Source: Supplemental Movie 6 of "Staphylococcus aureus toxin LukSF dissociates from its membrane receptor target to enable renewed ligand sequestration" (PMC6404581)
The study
The authors use single-molecule fluorescence microscopy to study how the two toxin components, LukS and LukF, assemble on cells carrying the human C5a receptor (hC5aR). The cells are human embryonic kidney (HEK 293T) cells stably expressing hC5aR fused to monomeric GFP.

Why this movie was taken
It follows LukS on the membrane of live cells without LukF. Cells were incubated with about 150 nM modified LukS carrying Alexa Fluor 647 (mS*), then washed. Red shows mS*; the green receptor channel is not shown. It is a single zoomed-in TIRF view, so only fluorescence near the coverslip is seen, under continuous high-intensity 647 nm excitation. Live-cell data were sampled at 20 ms per frame; this movie is sped up. The printed clock runs from 0.000 to 14.388, presumably seconds (about 0.13 per movie frame). Scale bar 2 µm.

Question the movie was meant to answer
How is labelled LukS distributed on the cell membrane, and how, if at all, does it move over time?

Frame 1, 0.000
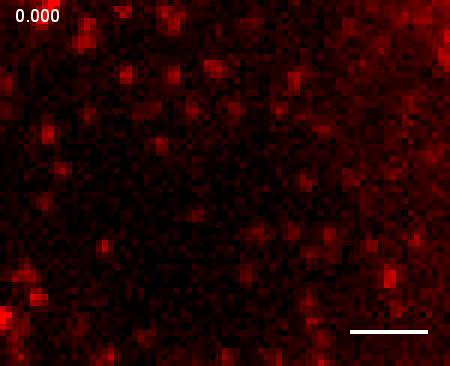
LukS is sitting on the cell surface as separate foci, the first stage of toxin attack held without its partner. LukS and LukF are secreted by *S. aureus* as soluble proteins. In other work, LukS docks on hC5aR, a seven-helix G protein-coupled receptor of neutrophils and other myeloid cells, then recruits LukF; alternating subunits, four of each, build an octameric β-barrel pore that permeabilises the membrane. These HEK cells carry hC5aR-mGFP, and no LukF is present, so complete LukSF pores are not expected.

After the wash, mS* remains as several dozen foci, most about 0.3–0.5 µm across, near the diffraction limit, so their size does not reveal the size of the complex. Most are probably receptor-bound LukS, although the hidden receptor channel means nonspecific attachment cannot be excluded. Their unequal brightness could reflect different numbers of LukS, dye labelling or depth in the TIRF field. The brighter patches at the margins may be clusters or crowded foci, while the haze on one side could be unresolved LukS or out-of-focus membrane.

The coming frames test whether LukS diffuses, is confined or stays fixed. Continuous excitation will bleach the dye, so a vanishing focus need not mean LukS has unbound.

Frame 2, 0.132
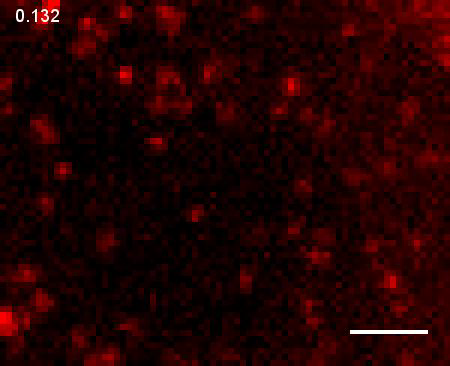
LukS is held on the membrane but not uniformly fixed: over 0.13 s, many foci keep their places while others appear to shift slightly. One compact focus in the upper left and several below it barely move, whereas some neighbours are displaced by about 0.1–0.2 µm, in no shared direction. That argues against drift of the whole cell and fits LukS jiggling with its receptor in the lipid bilayer. Dissolved toxin would diffuse micrometres in this time, so the persistent foci are attached.

A single step cannot separate slow diffusion from confinement. In other cells, a freely diffusing GPCR would typically move a few tenths of a micrometre in this interval, and the smallest shifts are close to localisation error.

Near the upper left, one sharp focus gives way to a diffuse group, which could be LukS moving during exposure or overlapping neighbours rather than assembly. A few dim foci fade, especially along the lower edge; bleaching, blinking, movement or unbinding could each explain this.

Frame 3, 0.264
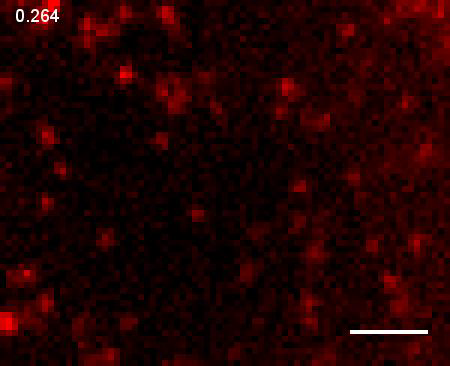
LukS continues to show a mixture of mobilities, with several foci now holding their places across successive intervals. The compact focus at upper left, the two lower ones at the left and the isolated one near the centre move by little more than localisation error. Their receptors may be slowed by the cortical actin mesh or by clustering, although LukS stuck nonspecifically to membrane or glass would look the same.

Other foci shift by about 0.1–0.2 µm in different directions, including the bright one right of upper centre. As a single-step estimate, this corresponds to roughly 0.02–0.08 µm²/s, within the slow range reported for membrane receptors in other cells.

The diffuse group at upper centre-left changes from two patches into one irregular patch, probably as unresolved LukS molecules move past each other; this is not evidence of oligomerisation. A neighbouring focus dims sharply while another faint one sharpens below it, but their identities cannot be linked. Bleaching, blinking or movement could explain the loss.

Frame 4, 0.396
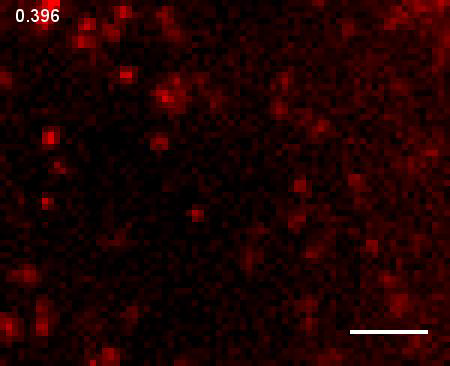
LukS keeps its mixed mobility, and the slow foci now stand out because they have held through three intervals. The isolated focus near the centre, the compact one at upper left and the lower of the two at the left move less than about 0.1 µm, as expected if their receptors are confined or the toxin is stuck.

Elsewhere LukS is less settled. A focus at lower left becomes a faint streak about 0.7 µm long, possibly a complex moving during exposure, although bleaching or blinking that exposes dim neighbours would look similar. Below it, one focus becomes two lobes about 0.5 µm apart, and an irregular group at the upper left resolves into separate foci. This probably reflects neighbouring LukS complexes diffusing apart or arriving nearby, not disassembly of an oligomer.

The bright focus right of upper centre and several on the right dim, as does the patch at the lower-left edge. Dye loss or movement could explain this; unbinding cannot be singled out.

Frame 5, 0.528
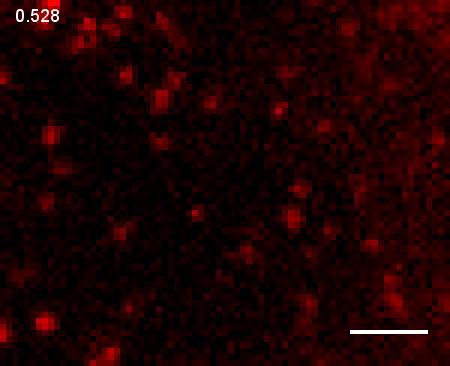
LukS stays on the membrane with mixed mobility, and several foci now brighten as well as dim. The isolated focus near the centre and the compact one at the left again stay within about 0.1 µm, consistent with confined receptors or stuck toxin. A focus right of centre brightens clearly, and another above it sharpens. Bleaching cannot cause a gain, so dye blinking, LukS moving closer to the coverslip or neighbours converging are likelier; with free toxin washed away, fresh binding is less likely.

The faint lower-left streak becomes a compact focus. If each frame is a single 20 ms exposure, my earlier motion-blur explanation is doubtful: smearing over 0.7 µm would need diffusion near 6 µm²/s, far above the other estimates. Dim neighbours or noise fit better.

The upper centre-left group now resolves into two foci about 0.6 µm apart, while the two lower-left lobes give way to one bright focus. This changing overlap suggests neighbouring complexes moving or blinking, not oligomers assembling or breaking up.

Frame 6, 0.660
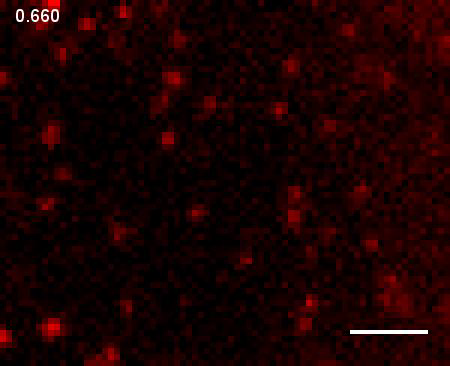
LukS mostly stays where it was on the membrane, but one well-defined focus at upper left, left of the close pair, goes dark within a single interval. No comparable spot appears within half a micrometre, so a short diffusive step is unlikely. An abrupt loss fits bleaching or blinking of a few dyes at most, though LukS could also have unbound or left the TIRF field.

Within the close pair, the lower focus fades while the upper brightens. Blinking or slight movement of separate complexes explains this more simply than toxin transfer between receptors.

The compact left-hand focus and isolated central focus again hold position, extending the evidence for confinement or sticking. The bright lower-left focus shifts about 0.2 µm, as does the one below the pair, equivalent to roughly 0.1 µm²/s from single steps. Near the lower right, one elongated signal becomes two foci about 0.6 µm apart, probably neighbours becoming resolved; splitting of a complex is not shown.

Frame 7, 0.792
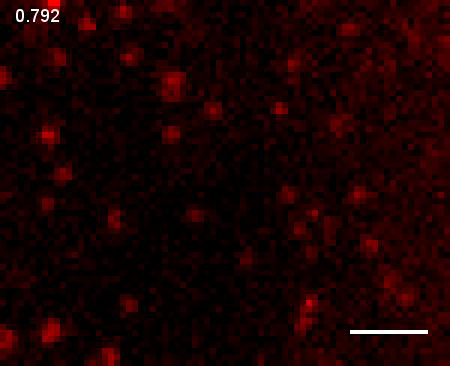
LukS keeps diffusing slowly across the membrane, and its complexes move close enough to overlap. The close pair at upper centre-left becomes one broad patch, with the upper focus displaced about 0.15 µm toward the fading lower one. Two foci overlapping within the diffraction limit explains this without binding between LukS molecules, and this pair has already merged and separated before.

Mobility still differs between neighbours. The compact left-hand focus and isolated central one stay put, though the latter dims. The focus below the pair shifts about 0.15 µm, and one at lower left about 0.3 µm, a single-step estimate near 0.2 µm²/s.

A focus appears up and to the left of the pair, where only faint haze lay nearby. If it is the one that went dark, the dye blinked and LukS never left, but movement of a dim neighbour about 0.5 µm away is also possible. Right of centre, one focus gives way to two dimmer ones, probably separate complexes moving or blinking; splitting is not shown.

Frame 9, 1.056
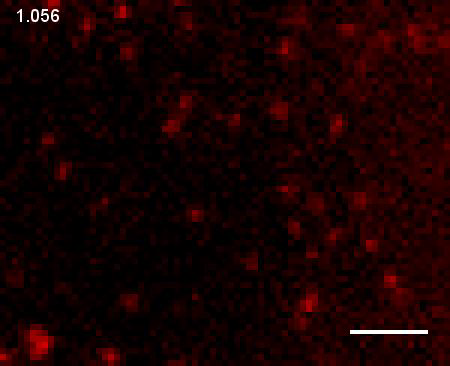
LukS remains mobile in the membrane, and its signal thins on the left side, probably through Alexa 647 bleaching. The compact left-hand focus dims over two successive intervals while shifting only about 0.1 µm. That fits a slow complex losing signal from more than one dye, though blinking or a change in depth is possible. Two other left-side foci and one at the left edge disappear; unbinding cannot be excluded.

The broad patch at upper centre-left fades and spreads, then a smaller focus appears about 0.5 µm away. If this is the same LukS, it moved at roughly 0.3 µm²/s, but a dim neighbour may have been unmasked. The focus below shifts about 0.2 µm toward it, leaving the two separate.

The bright lower-left signal first brightens, then broadens and shifts about 0.4 µm, probably as neighbouring complexes overlap rather than oligomerise. The central focus still holds position, strengthening the case for confinement or sticking.

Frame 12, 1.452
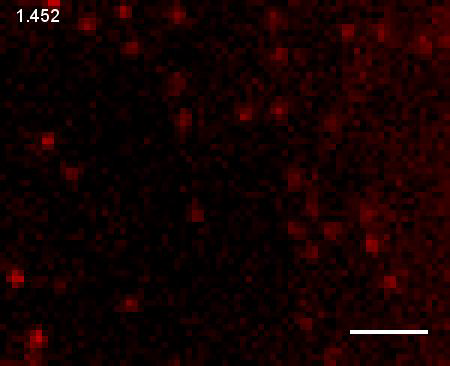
LukS complexes pass close together and then part, which argues against lasting self-association. At upper centre-left, two foci blur into one patch at 1.188, are resolved again at 1.320 and stand about 0.9 µm apart by 1.452. The upper one moves about 0.4 µm in the last step, roughly 0.3 µm²/s if it is the same complex, so independent diffusion with brief optical overlap is the simplest reading.

Neighbours still differ. The lower of the two left-hand foci creeps about 0.2 µm while the one above it stays put. The central focus and two at lower right also hold position, probably confined or stuck.

Two abrupt changes probably reflect dye behaviour. A bright focus at lower right goes dark between 1.188 and 1.320, leaving a dim neighbour: bleaching or blinking fits, though unbinding remains possible. At the left edge, a faint patch becomes a bright focus almost in place, suggesting blink recovery or movement closer to the coverslip; a converging neighbour is also possible.

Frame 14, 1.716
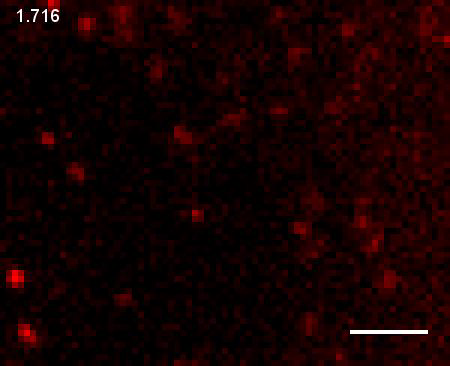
LukS complexes that overlapped at 1.188 are now clearly independent: the upper centre-left pair stands about 1.8 µm apart, up from 0.9 µm. The upper one takes two steps of roughly 0.3 µm up and to the left, about 0.2–0.3 µm²/s if its identity is right. The lower one moves about 0.4 µm and then barely 0.1 µm, in keeping with random or intermittently hindered diffusion. This strengthens the case that their earlier merging was overlap; two steps in one direction do not show active transport.

Nearby, one LukS focus drifts about 0.4 µm toward the lower partner while its right-hand neighbour fades in place. The central and upper left-hand foci still hold position, so confined or stuck LukS lies within micrometres of mobile LukS.

The left-edge focus brightens further without moving, making a passing neighbour less likely than dye recovery or membrane approaching the coverslip. Several right-side foci fade, probably through bleaching or blinking.

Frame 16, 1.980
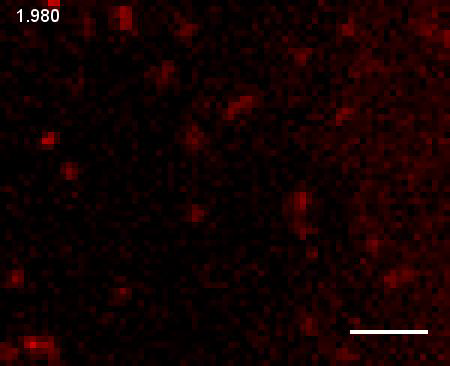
LukS complexes keep wandering without a preferred direction. The upper member of the pair that had separated moves only about 0.1 µm, then turns back about 0.2 µm down and to the right, while its partner makes similarly short steps and blurs. They remain about 1.8 µm apart, so the earlier run up and to the left was probably a chance stretch of diffusion.

Slow LukS persists nearby: the central and upper left-hand foci hold position, and the lower left-hand one creeps about 0.2 µm over two steps.

The left-edge focus fades in place over both intervals, reversing its earlier rise; dye blinking or bleaching, or membrane moving away from the coverslip, fits better than lateral movement. Near the top, a focus holds through 1.848 and is gone by 1.980, while two neighbours become one brighter focus about 0.9 µm away. That distance makes a single diffusive step unlikely, so dye loss and optical overlap are simpler. Right of centre, signal shifts about 0.7 µm to where a faint neighbour already lay, probably different complexes changing brightness.

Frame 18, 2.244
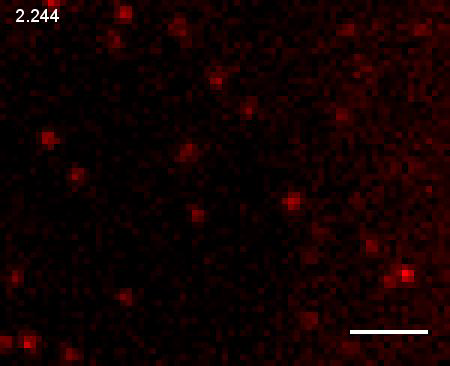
LukS complexes keep parting after overlap, while dyes switch on and off beside them. Right of centre, an elongated signal resolves into three foci; the top one then becomes compact while the lower two fade, and the merged lower-left signal also separates. These are better read as neighbours than as oligomers splitting.

The upper member of the tracked pair shifts about 0.3 µm, then vanishes. A focus about 1.6 µm to its right was already faintly lit while it was still visible, so this is not one long jump; bleaching or blinking probably ended the track, though unbinding remains possible. Its partner moves 0.1 then about 0.3 µm, still irregularly.

At lower right, one focus brightens in place beside a dim neighbour, suggesting dye recovery or closer membrane. It lies about 2.6 µm from the lower-right focus that went dark by 1.320, so it cannot show that that LukS stayed bound. The central and upper left-hand foci hold position, while the lower left-hand one steps about 0.25 µm, then pauses.

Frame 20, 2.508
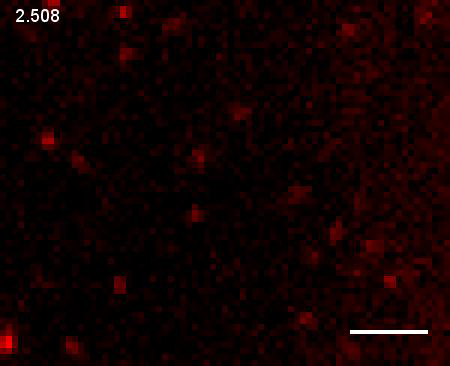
LukS that stays lit keeps diffusing slowly, while dye loss removes neighbouring signals. At lower right, the bright focus holds through 2.376, then is gone by 2.508. The neighbour about 0.5 µm away was already lit beside it, so this is not a jump. Bleaching or blinking is likelier than unbinding, though neither unbinding nor exit from the TIRF field is excluded. The bright focus right of centre instead fades over two intervals and shifts about 0.25 µm, which could be loss of more than one dye. Below it, a dim focus strengthens after shifting about 0.4 µm, if it is the same LukS.

Mobility remains mixed: the central and upper left-hand foci hold position, the lower left-hand one steps about 0.2 µm twice, and a focus near the top moves about 0.35 µm (roughly 0.2 µm²/s), then 0.1 µm. At the lower-left corner, two foci give way to one bright signal, probably overlap or unequal dye changes, as LukS oligomerisation cannot be inferred.

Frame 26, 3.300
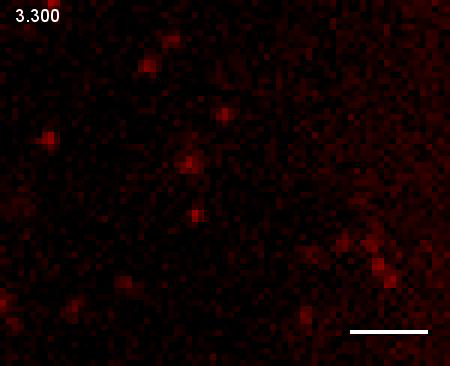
LukS shows both kinds of behaviour over a longer stretch: some complexes stay put for 0.8 s while others wander. The central and upper left-hand foci hold position, as do one near the scale bar and several at lower right. A focus near the lower-left corner travels about 0.9 µm upward, mostly in two late steps, and one near the top about 0.65 µm. If their identities are right, these give roughly 0.3 and 0.1 µm²/s, as expected for receptor-bound LukS in the membrane.

The lower left-hand LukS comes within about 0.6 µm of its slow neighbour, backs off slightly, then fades by 3.168, so the encounter brings no capture. At lower right, one focus holds for several frames, then apparently shifts 0.5–0.6 µm in one interval and settles between two fixed ones. It may have hopped between confinement zones, but one dye switching off as another switches on would look the same.

The bright corner signal collapses between 2.772 and 2.904, too abruptly for gradual dye loss; bleaching, membrane withdrawal, exit from view or unbinding could explain it.

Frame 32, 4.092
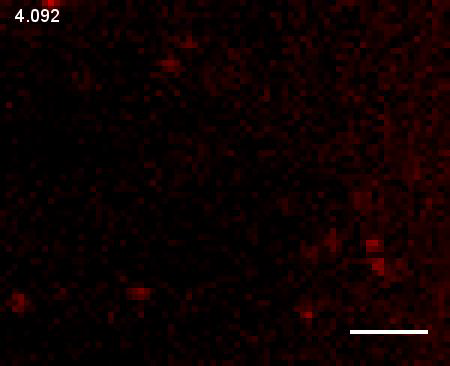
LukS's long-held foci now go dark, probably because their Alexa 647 is exhausted rather than because the toxin leaves. The upper left-hand focus holds position through 3.696 and is gone by 3.828. The central focus, which has kept within about 0.05 µm for 3.8 s, is gone by 3.960. LukS in the middle of the view also vanishes by 3.828, but it was no fixed focus: it is the lower member of the pair followed since 1.452, which wandered more than 1 µm and has stayed within about 0.2 µm only since about 3.2. None leaves a visible track. Bleaching or blinking fits this best, but local membrane lift or unbinding remains possible. Signal persists at the lower left and right, so the whole cell has not left the TIRF field.

Near the top, two LukS foci about 0.9 µm apart converge, overlap from 3.564 to 3.828, then part to roughly 0.65 µm. That again argues against lasting association, though a brief contact would look the same.

One lower-left focus creeps about 0.45 µm in small steps (roughly 0.07 µm²/s). At lower right, a row of three holds still until its lowest member goes dark in the last interval; these neighbours were independent in signal, whatever confines them.

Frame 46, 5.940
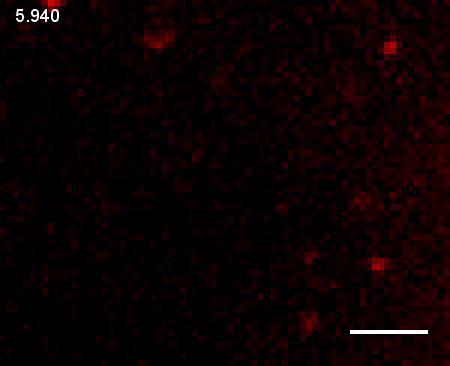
One LukS complex now shows most directly that darkness need not mean release. The bright focus at lower right is at full strength at 4.884, sinks almost into background at 5.016 and is back at full strength by 5.148 within about 0.1 µm, remaining there through 5.940. Alexa 647 blinking on LukS that stayed bound is the simplest reading; brief membrane lift is possible. Its upper neighbour disappears by 4.356 and does not return, so bleaching is likelier there.

The two LukS foci near the top meet and part repeatedly. They stand about 0.9 µm apart at 4.356, lie within about 0.4 µm or merged from 4.620 to 5.280, are clearly resolved 0.8 µm apart at 5.412, and from 5.676 are again about 0.4 µm apart. The separation argues against stable binding. Yet independent complexes at the diffusion estimated earlier would tend to drift further apart, so a shared membrane domain or weak receptor association is plausible.

The lower-left creeping focus almost stops, then is lost by 5.544. At upper right, one focus is lit in place from 4.620 to 5.016, and another lights at 5.544 and stays put: dye recovery or membrane approach, more likely than new binding after the wash.

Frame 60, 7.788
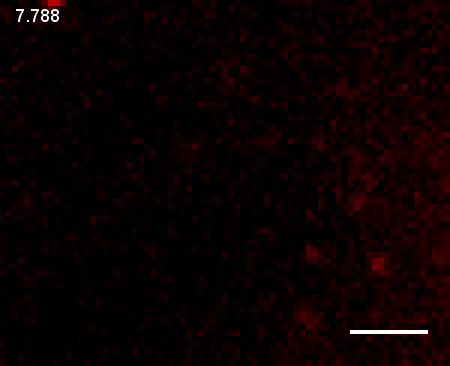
LukS that is still visible is now mostly almost immobile, so slow motion lasts for seconds in at least part of this population. The bright focus at lower right keeps within about 0.1 µm for 1.85 s, as does its left-hand neighbour. The focus below that neighbour shifts by up to about 0.3 µm but turns back, whereas free diffusion at the 0.1 µm²/s estimated earlier would typically carry it about 0.9 µm. Confined receptors fit this, though stuck toxin is still possible for the stillest foci. So few foci remain that they may not represent all the LukS.

The pair near the top becomes one compact focus by 6.204, stays within about 0.3 µm of its mean position, then fades and is gone by 7.656. If one partner bleached, the other remained slow and perhaps confined alone, so a shared patch of membrane could explain their repeated meetings without LukS self-association.

The upper-right focus is gone by 6.204, and another appears briefly right of centre, probably through dye bleaching or blinking.

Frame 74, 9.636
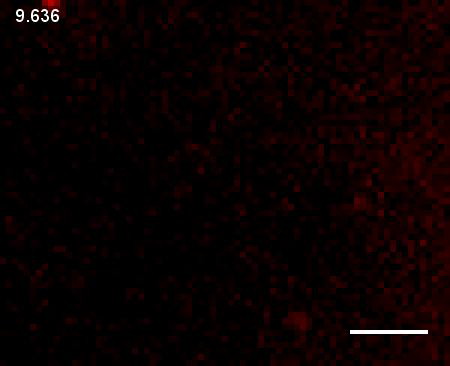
One of LukS's steadiest foci stays put until its light fails, which points to dye loss at a fixed site rather than movement. The bright focus at lower right keeps within about 0.1 µm through 9.372, falls to about half its brightness at 9.504 and is gone by 9.636, with no comparable focus nearby. It has held that place for more than 4 s since its last dark spell, when free diffusion at 0.1 µm²/s would typically have carried it more than 1 µm. That fits a tightly confined receptor or stuck toxin. Loss over two intervals suggests one dye failing during an exposure, or two failing in turn. Having blinked before, it could return; unbinding is not excluded. A brighter LukS focus cut by the upper margin has stayed lit at one site since the start, so dyes differ widely in how long they last, or that site carries more of them.

Its lower-right counterpart's left-hand neighbour flickers in place, dipping at 8.844 and recovering at 8.976, then is lost by 9.372, probably through blinking and bleaching. The lowest LukS focus still wanders within about 0.3 µm without escaping, which favours confinement over rigid sticking for that one. A dim focus above also holds position.

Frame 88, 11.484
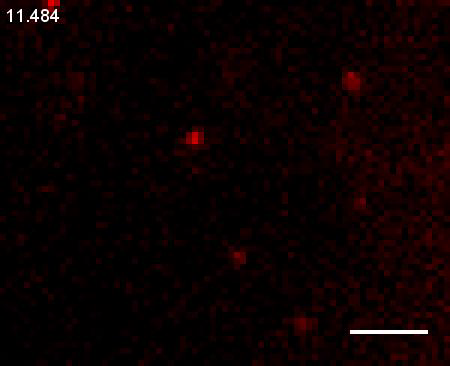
LukS signal reappears at scattered sites after most of the field has gone dark, so the loss was not simply permanent bleaching of everything. Two foci light at upper right by 10.164. One is gone by 10.428, but the other stays within about 0.1 µm through 11.484, arguing that it is bound to a confined receptor or stuck. A dimmer focus shows at upper left from 10.560 to 10.824, and another lights below centre by 10.956 and also stays put. Their staggered timing fits individual Alexa 647 dyes recovering better than the whole membrane approaching the coverslip. LukS diffusing in from unbleached membrane, or released toxin rebinding, is also possible.

Above centre, a faint, diffuse signal at 11.220 sharpens and brightens over two intervals into a bright focus about 0.4 µm away; LukS may have moved closer to the coverslip, or a different molecule lit.

The lowest focus still wanders within about 0.2 µm, extending its confinement. The former bright lower-right focus has not returned, so bleaching or unbinding now looks likelier there than another short blink.

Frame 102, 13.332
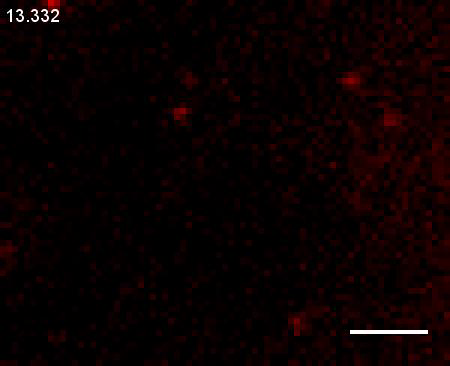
The LukS that can still be seen is almost all held in place, and individual dyes continue to switch on and off around it. The upper-right focus has kept within about 0.1 µm for roughly 3 s, and the one below centre held just as tightly before dimming by 13.068 and disappearing by 13.332. Such stillness fits tightly confined receptors or toxin stuck to membrane or glass. The lowest focus shifts about 0.3 µm but stays in its patch, which still favours confinement over rigid sticking.

The sharp LukS focus above centre goes dark between 11.484 and 11.748. A focus about 0.7 µm away is faint at 13.068 and clear by 13.332. If it is the same complex, it blinked and diffused at about 0.07 µm²/s, but another molecule could have lit. A dim neighbour above flickers in one place, and a new focus lights at the right. Dye recovery is likelier than fresh binding, though LukS diffusing in or approaching the coverslip is possible.

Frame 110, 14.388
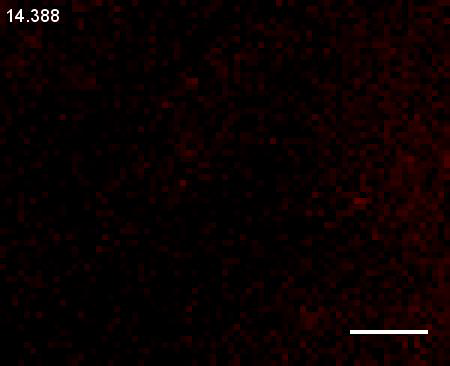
LukS ends the movie almost dark, and two of its brightest sites fail in different ways. The focus at the upper margin, lit at one place since the start, drops to about half at 13.596 and is gone by 13.728, as expected when the last one or two dyes fail, though unbinding is not excluded. The upper-right focus shows how far signal can vary without the complex moving: it falls to about half at 13.464, recovers to its brightest by 13.860–13.992 and is at background by 14.388, always within about 0.1 µm of the same site. Its neighbours do not brighten with it, so dye blinking, perhaps with more than one Alexa 647 present, fits better than the whole membrane approaching the coverslip. Its final loss is probably dye failure, though unbinding remains possible.

The lowest LukS focus stays within about 0.25 µm until it sinks almost to background at 14.388, still behaving as confined. The focus above centre fades by 13.596, too soon to test whether it was diffusing. A dim focus at the right flickers in one place, and another lights near the centre only at 13.596 and 13.728.

Overall, LukS without LukF sits in discrete foci, some diffusing slowly and others confined or stuck. The late survivors favour slow complexes, and this view cannot prove receptor binding or oligomer size.

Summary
LukS is the receptor-binding half of the toxin. In other work it docks on hC5aR, recruits LukF and builds an octameric pore (PMC7174503); without LukF here, it should stop at the docking step. At 0.000 several dozen separate LukS foci sit on the membrane. Through about 3.3 some keep within roughly 0.1 µm of one place while others wander in no shared direction, at about 0.07–0.3 µm²/s where identity could be followed. Foci overlap and part, as at 1.188–1.716, when a pair separates to 1.8 µm.

Foci are lost from the start, and from about 3.7 long-held ones also go dark in place, probably as Alexa 647 bleaches. One at lower right nearly vanishes at 5.016 and is back by 5.148 at the same site, so darkness need not mean release. By 5.940 few remain, mostly slow. Scattered foci light again after 10, probably through dye recovery. A bright focus at the upper margin stays lit at one site until 13.596, and by 14.388 the field is almost dark. LukS unbinding cannot be excluded as part of the loss.

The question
The movie answers this partly. LukS is distributed as discrete, near-diffraction-limited foci of unequal brightness, with crowded patches at some margins (0.000, 0.660). Its mobility is mixed. Of about 40 foci followed for at least 0.66 s, roughly half barely diffuse (below 0.01 µm²/s) and the rest spread up to about 0.2 µm²/s. Similar confined, slow and fast classes (0.01, 0.04 and 0.14 µm²/s) are reported for another GPCR, the muscarinic M1 receptor (PMC11090110). Mobile examples are at 1.452–1.716 and 2.508–3.300; held examples are the central and upper left-hand foci to about 3.7 and the lower-right one at 5.148–9.372. No directed transport is evident.

It does not show that each focus is bound to hC5aR, because the receptor channel is hidden, nor how many LukS it contains. The true proportions of mobile and confined LukS need tracking at the full 20 ms rate, since fast foci are harder to link here and bleaching leaves a biased sample late on.

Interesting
1. The lowest right-hand focus wanders within about 0.3 µm from about 1.5 to 14.256. Its mean-squared displacement levels off near 0.02–0.04 µm², yet it moves several times more than the stillest foci, so it is probably corralled, not stuck. Confidence is moderate to high for confinement, low for its cause. Test: track LukS with hC5aR-mGFP, with and without actin disruption (which slowed M1 receptors in PMC11090110), and use receptor-free cells to measure nonspecific sticking.

2. Two foci near the top meet and part repeatedly from 3.3 to 5.940, never more than about 1 µm apart; they are clearly resolved at 5.412 between two overlaps. This could mean a shared membrane domain, weak receptor association or chance. Confidence is low. Test: two-colour LukS co-tracking against simulated random overlap, with stepwise photobleaching to count molecules.

3. A dim focus at the right flickers at one site in about three-quarters of the intervals from 5.676 to 14.388, staying within about 0.15 µm. It could be one blinking LukS or a site that repeatedly captures LukS, such as a clathrin-coated pit. Confidence is high for a recurring site, low for its nature. Test: use a non-blinking label and a clathrin marker.

